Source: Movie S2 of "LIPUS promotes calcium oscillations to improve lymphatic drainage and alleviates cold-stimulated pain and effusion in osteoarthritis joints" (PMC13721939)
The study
The authors work on osteoarthritis, cold exposure and joint lymphatic drainage in mice. In culture they film calcium in lymphatic endothelial cells (mouse line SVEC4-10) at different temperatures, with or without low-intensity pulsed ultrasound (LIPUS).

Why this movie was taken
It is one of a set comparing 37 °C, 33 °C and 33 °C with LIPUS. The label here reads 33 °C, with no mention of ultrasound, so it is taken to be the 33 °C condition without LIPUS; the file's caption does not confirm this. 33 °C was chosen to imitate the temperature inside a mouse joint when the surroundings are at 4 °C. Cells are loaded with Fluo-4 AM (green, brighter when intracellular calcium rises) and filmed on an inverted fluorescence microscope. Single panel; white circles mark two cells, and the file does not say why. The printed clock runs from 00:00 to 20:00, read as minutes:seconds. No scale bar.

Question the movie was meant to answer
How does the calcium signal in individual cells behave over 20 minutes at 33 °C, and in how many cells does it change?

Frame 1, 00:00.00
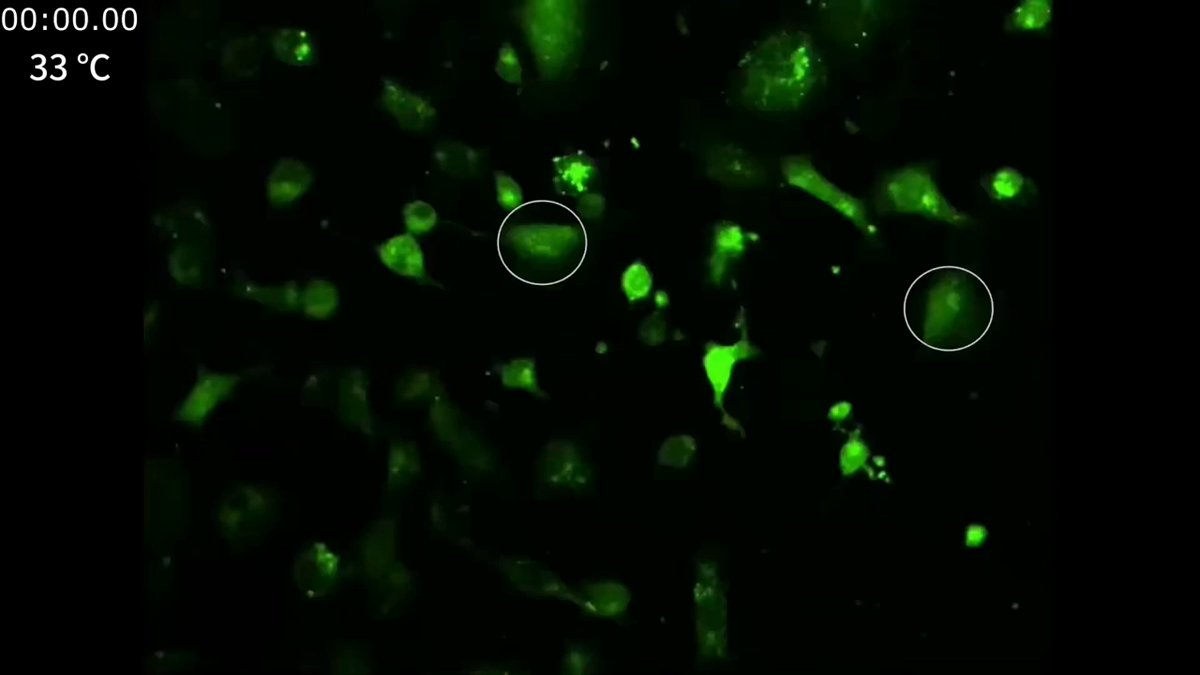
These are lymphatic endothelial cells (SVEC4-10), the kind that line the vessels draining a joint. Such cells keep cytosolic calcium low, about 45 nM in resting human dermal lymphatic endothelium (PMC4385995): SERCA pumps load it into the ER, and plasma-membrane pumps and exchangers expel it. IP3-receptor release and entry through store-operated or mechanosensitive channels can raise it, which in endothelium feeds into nitric oxide production, contractility and junction control. Cooling to 33 °C should slow the pumps and alter channel gating, so the experiment asks whether individual cells still fire, drift or stay quiet over 20 minutes.

At time zero the cells are sparse, not a sealed monolayer. Some are spread or spindle-shaped with thin processes; others are rounded, so coupling through gap junctions is probably limited to the few that touch. Fluo-4 differs greatly between cells: many are dim, including the two circled, spread cells, while a compact, branched cell and several rounded ones are very bright. About a quarter of the branched cell's body is already at the recording's ceiling, so a rise there could be hidden. One frame cannot equate brightness with calcium, because Fluo-4 is not ratiometric and thicker or better-loaded cells also look brighter. Bright puncta in several cells suggest dye trapped in organelles, and small bright bodies beside one rounded cell may be blebs from a stressed or dying cell. Each cell's own starting level is therefore the baseline.

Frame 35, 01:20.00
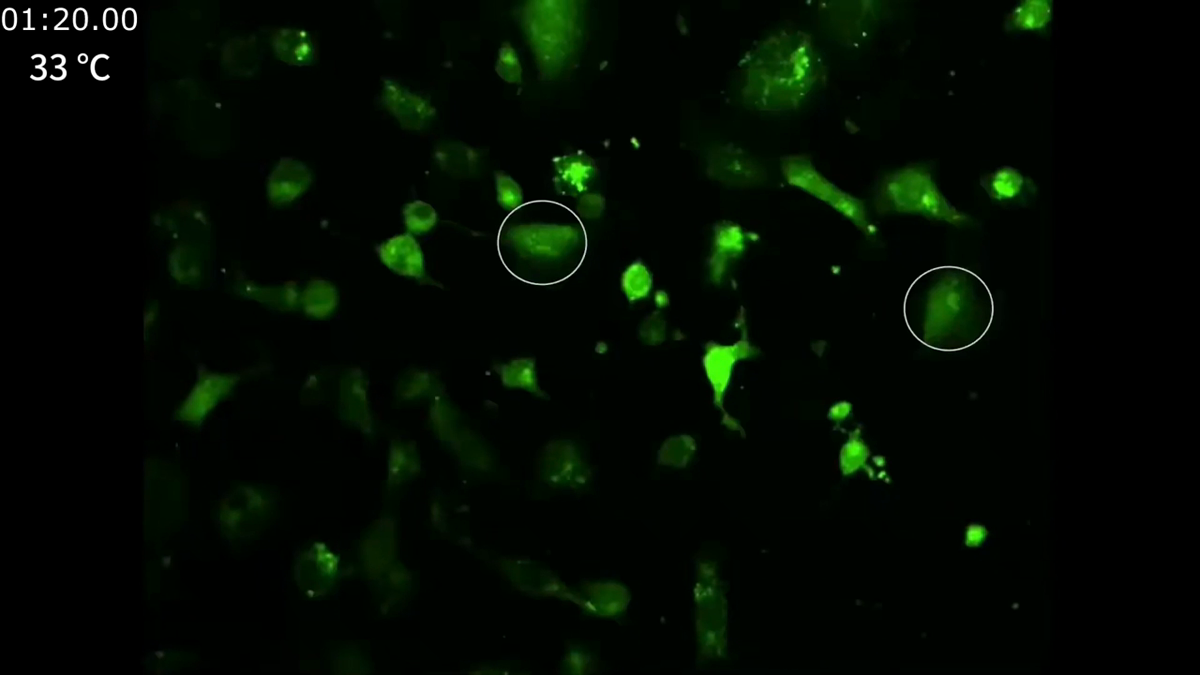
The cells show no change at all in Fluo-4 or shape through 01:20, and the stillness is probably not physiological. The clock advances in 8-second steps, yet every cell, bleb and loose fragment keeps exactly the same form; even the bright cell above the branched one, whose weakly anchored trailing part should at least waver, does not move. This is most likely one image held under a running clock.

These 80 seconds therefore say nothing about whether calcium entry and removal are balanced at 33 °C. Transients lasting tens of seconds could have come and gone unseen, and the persistence of the bright cells and bright puncta cannot separate heavy dye loading or thickness from chronically raised calcium. The opening image remains useful as each cell's starting level.

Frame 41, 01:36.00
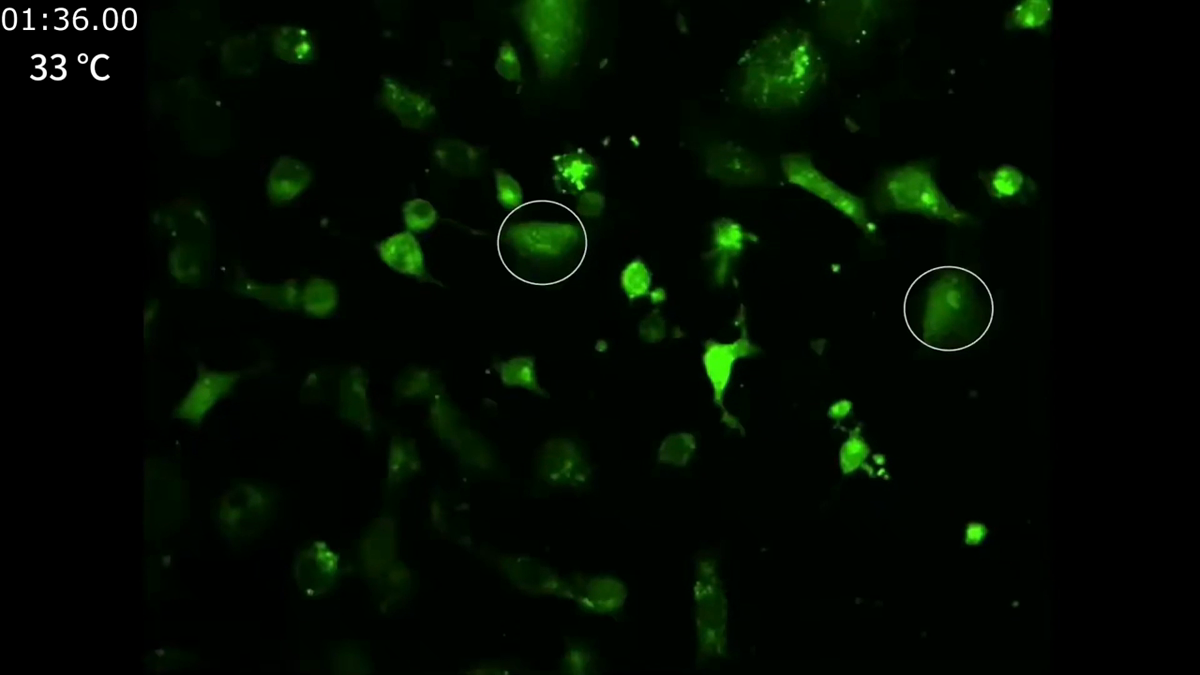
The cells are seen at a second moment here, and both circled cells and their neighbours still show Fluo-4 close to their starting levels, with no spike or spread between touching cells. Because the preceding picture stood still until 01:28, the real time between the two moments is uncertain, and two samples cannot exclude transients or slow oscillations.

What changes is the shape of a few poorly spread cells, not their calcium. The bright cell above the branched one goes from a broad trailing part to a thinner, forked-looking one, and the small body beside a neighbouring rounded cell comes to lie closer to it. Low in the field, the rounded cell of a tethered pair also begins to shift toward its spread partner. Weak adhesion probably lets such cells swing, pull in a process or be pulled. The whole field shifts very slightly in the same step, which is too little to explain these changes, though a focus change may contribute and active contraction is not established. The bright cell's head does not flare as its tail changes, so no large calcium rise accompanies it.

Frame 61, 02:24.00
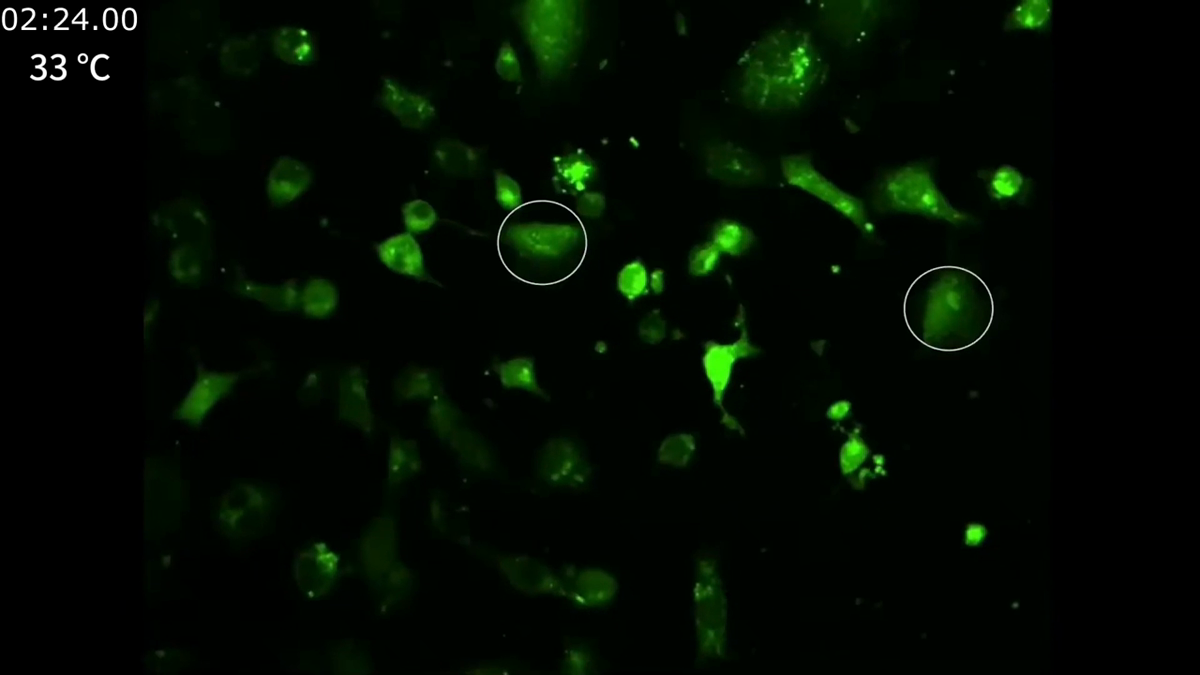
The spread cells, including both circled ones, still hold calcium near their starting levels at 33 °C, within about 3%, with no spike or wave in the images through 02:24. The active cells are the poorly spread ones, and what they change is shape.

The bright cell above the branched one keeps its thin, forked tail until 02:00. By 02:08 a compact, bright lobe sits against its head instead, and it persists. The tail probably lost adhesion and rounded up, gathering dye into a thicker volume; a loosely attached second cell swinging into focus could look the same. The lobe's brightness is therefore not evidence of a calcium rise, and the head shows no clear flare.

Low in the field, the rounded cell of the tethered pair is drawn toward its spread partner along the process joining them, by nearly half its own diameter since the opening image. Tension in the tether, probably from actomyosin, could pull in a weakly anchored cell, and partial loss of adhesion would look the same. Other spread cells stay in place, so stage movement cannot explain it. The small body by the rounded neighbour also reshapes, and the cell with several small bodies gains a dim lobe at its lower edge, which makes blebbing plausible, though drifting fragments remain possible.

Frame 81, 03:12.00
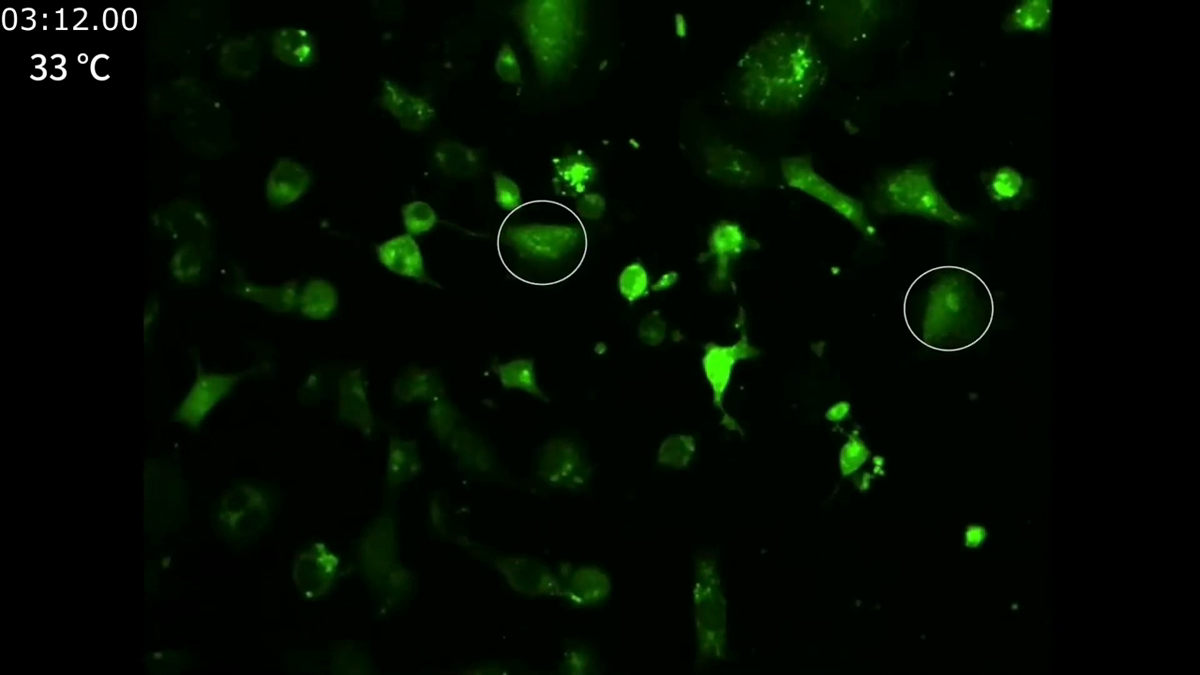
The spread cells, including both circled ones, still hold Fluo-4 within a few percent of their starting levels through 03:12, with no clear calcium spike or intercellular wave. Calcium entry and removal still appear balanced, though new images come only about every 14 seconds, so brief transients and slow oscillations remain possible.

One small object does brighten sharply: a rod-shaped body about a third the length of a spread cell, near the large punctate cell at the top, becomes about fivefold brighter, mostly between 02:56 and 03:12, without leaving its place. It is too small to be an intact spread cell. It is probably a cell fragment rolling or coming into focus, although a calcium rise inside it cannot be excluded.

The poorly spread cells keep moving. The bright cell above the branched one shows a short side process by 02:40 and keeps its compact lobe through 02:48. By 02:56 a dimmer, thinner, irregular tail has replaced the lobe, and it persists. This reversal weakens my earlier idea that the tail had simply detached and rounded up; a loosely anchored part swinging or changing focus, or reversible protrusion and retraction, fits better. The tethered rounded cell keeps closing on its partner, more slowly. The small body beside the other rounded cell tilts back and forth, as a tethered bleb or loose fragment would.

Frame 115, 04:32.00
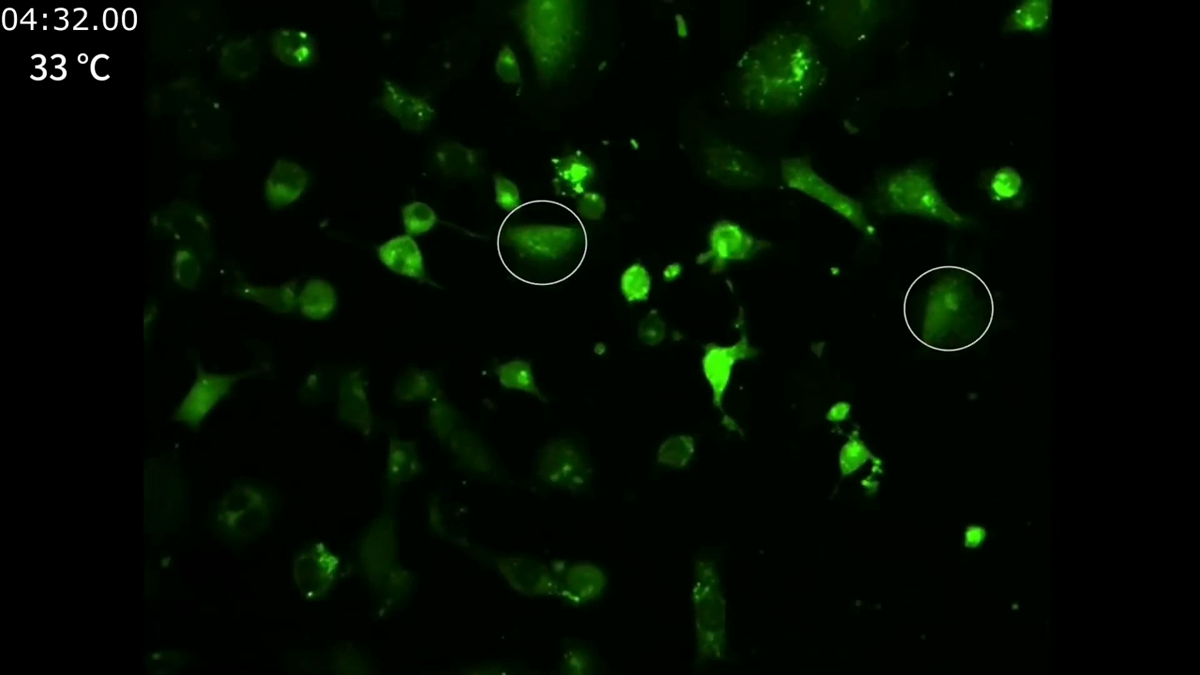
The spread cells show no Fluo-4 spike or wave through 04:32, but their baselines have begun to drift apart. The upper circled cell is about 8% and the other about 11% dimmer than at 01:36, and two spread neighbours near the latter have lost 15 to 20%, while several cells on the opposite side of the field are about 10% brighter. Bleaching alone should dim all of them, so uneven focus, shape change or dye loss probably contributes; a fall in calcium in some cells is also possible.

The bright cell above the branched one now remodels its edge more clearly. By 03:28 it bulges on the side opposite its small side process while its lower tail persists. By 03:36 the bulge is a broad, dim lobe and the tail has shortened. The cell then stays compact until 04:16, and by 04:32 the lobe has given way to a pointed process, with thin projections on the other side. New protrusion on one side as the tail withdraws favours active, probably actomyosin-driven blebbing or spreading over the passive swinging I suggested earlier.

The tethered rounded cell has now moved about three quarters of its diameter toward its partner since the opening. The small body beside the other rounded cell becomes more compact, and those beside the fragmenting-looking cell rearrange, which fits blebs or tethered fragments.

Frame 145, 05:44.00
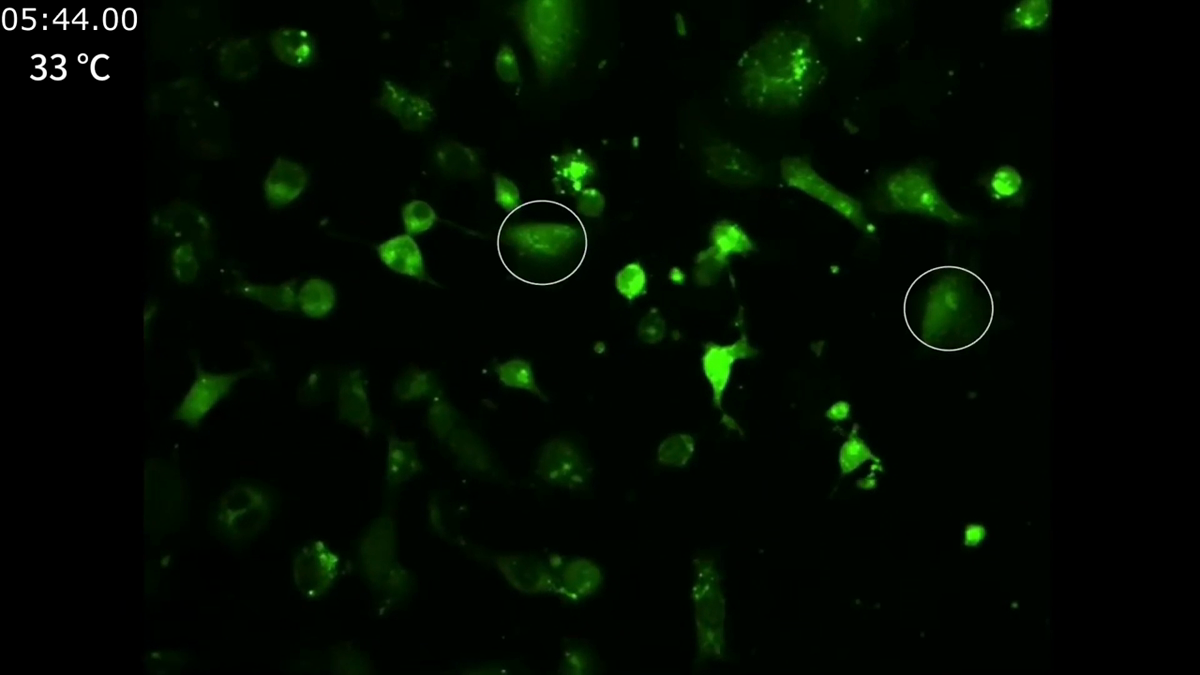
The spread cells, including both circled ones, show no Fluo-4 transient or wave through 05:44. The circled cells stay about 6% and 12% below their opening level, so their dimming has slowed, while a few poorly attached cells remain mechanically active.

The bright cell above the branched one keeps its pointed process until at least 05:36. By 04:56 a rounded, dim lobe appears on its lower side, where the thin projections were, away from that process. The lobe persists in varying form, with a projection lying across it around 05:12 to 05:36, and is rounded again at 05:44. Appearance between one image and the next fits a bleb, in which cortical pressure pushes cytoplasm into detached membrane; in other cells blebs expand over 10 to 30 seconds (PMC4632591). Its dimness probably reflects thinness or a position out of focus rather than low calcium: in a colon carcinoma line calcium rises in expanding blebs (PMC7817837), and at this image rate such a local rise could be missed.

The rod-shaped body near the top fades again in place. The small body beside the rounded cell becomes rounder and lies slightly farther away, as a loose fragment or tethered bleb could.

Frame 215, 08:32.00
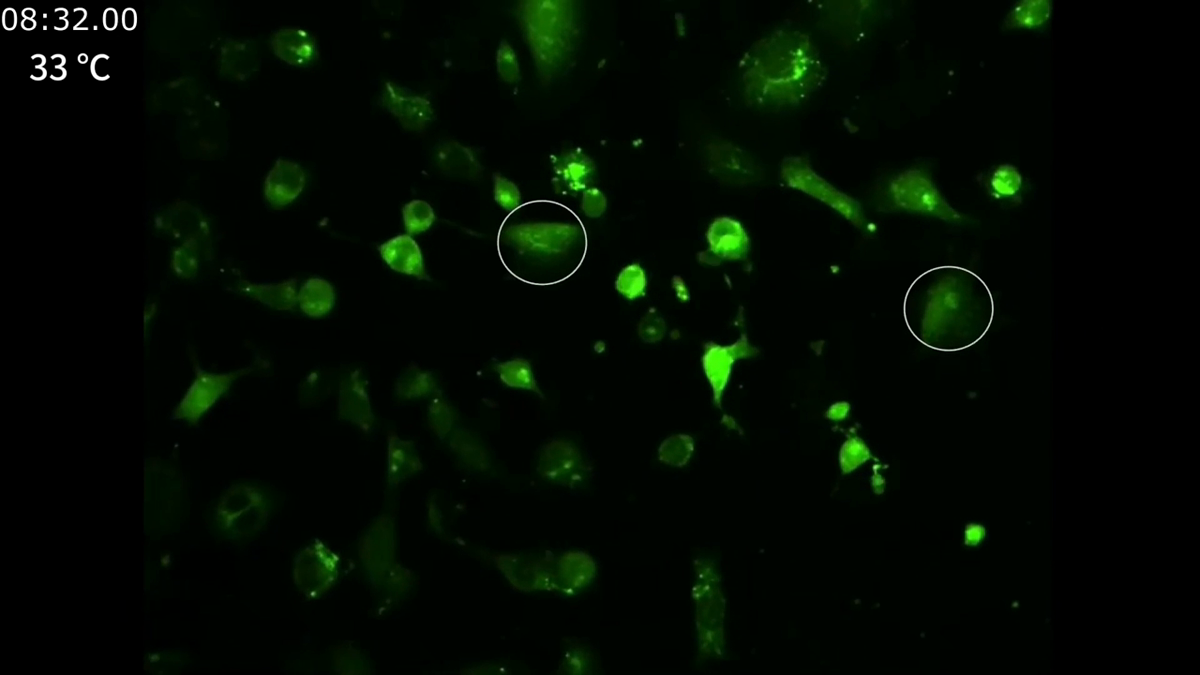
The spread cells, including both circled ones, show no Fluo-4 spike or wave through 08:32, but the slow drift continues: the circled cells are now about 8% and 16% below their opening level. In the large spread cell near the top and a few others, bright puncta now look more like curved strands. Dye-holding organelles may be rearranging, but a small focus change could do the same and would also help explain the dimming.

The bright cell above the branched one goes through a fuller cycle of shape change. By 06:16 its dim lobe is larger and a second has emerged opposite, extending on a narrow neck by 07:12. Both then shrink, and by 08:32 the cell is nearly round with small remnants. Cortical actomyosin probably pulled cytoplasm back in, as in bleb retraction, though lobes leaving focus could contribute. Its brighter rim and centre coincide with rounding, so thickness explains them at least as well as calcium.

The tethered rounded cell has come to rest against its spread partner, about one of its own diameters from where it began, and the thread joining the branched cell to its lower process thins. Both fit slow retraction of weakly anchored parts. The small body beside the other rounded cell lengthens into a beaded strand, and those beside the fragmenting-looking cell line up, which suggests fragmenting, possibly dying material.

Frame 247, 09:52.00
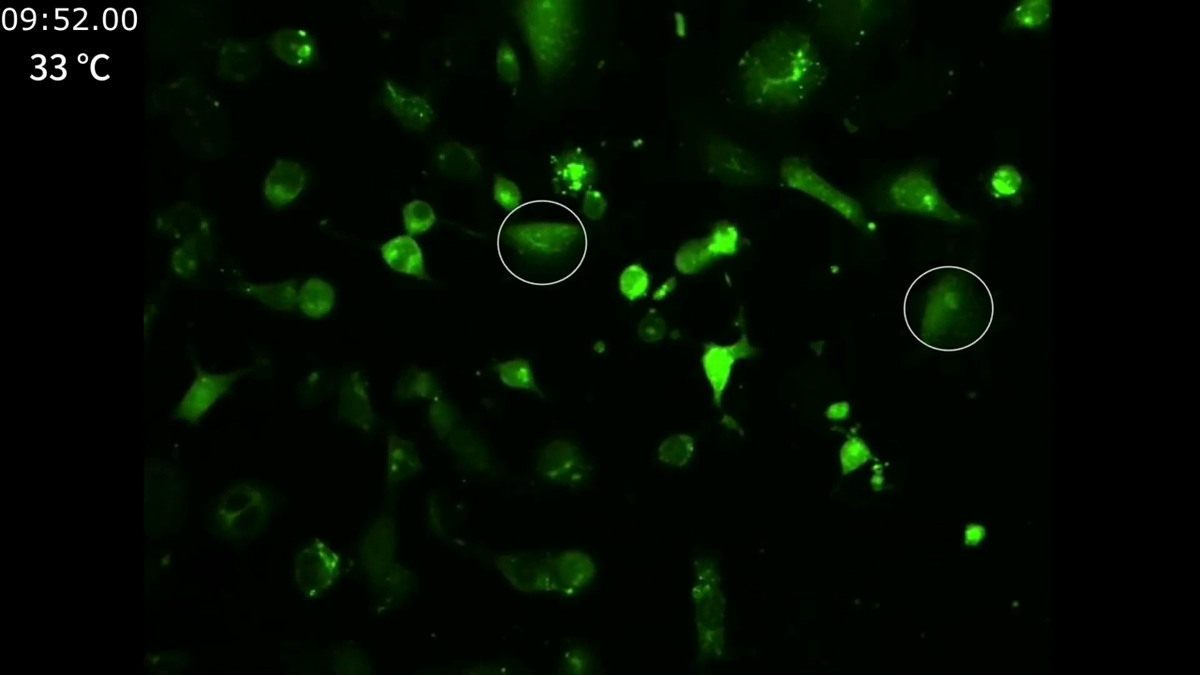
One dim spread cell gives a small Fluo-4 rise that looks like a calcium transient. In the chain of three dim, touching cells left of the lower centre, the middle cell brightens across its body by about 18%, beginning at 09:44, without an obvious change in outline. Its lower neighbour does not follow; the upper one brightens slightly, but its bright patch also shifts. The rise is modest, so local thickening is a weaker alternative. Both circled cells show no spike and have slowly dimmed by about 11% and 16% since the opening.

The bright cell above the branched one, nearly round at 08:32, starts another cycle of shape change. The dim remnant on its lower side enlarges by 08:56, becomes an elongated lobe by 09:12 and is broad and smooth-edged by 09:52, while the head shrinks. The paired growth and shrinkage suggest that cortical contraction drives cytoplasm from the head into a large bleb, probably leaving dye-rich organelles behind. This filling takes about 80 seconds. The lobe's late brightening fits filling or a return to focus as well as a calcium rise.

The rod-shaped body near the top brightens in place again. The small body by the rounded cell shortens, lengthens and turns, which favours a tumbling, tethered fragment. The dim round body beside the punctate cell looks smaller by 09:52, possibly through bleb retraction or defocus.

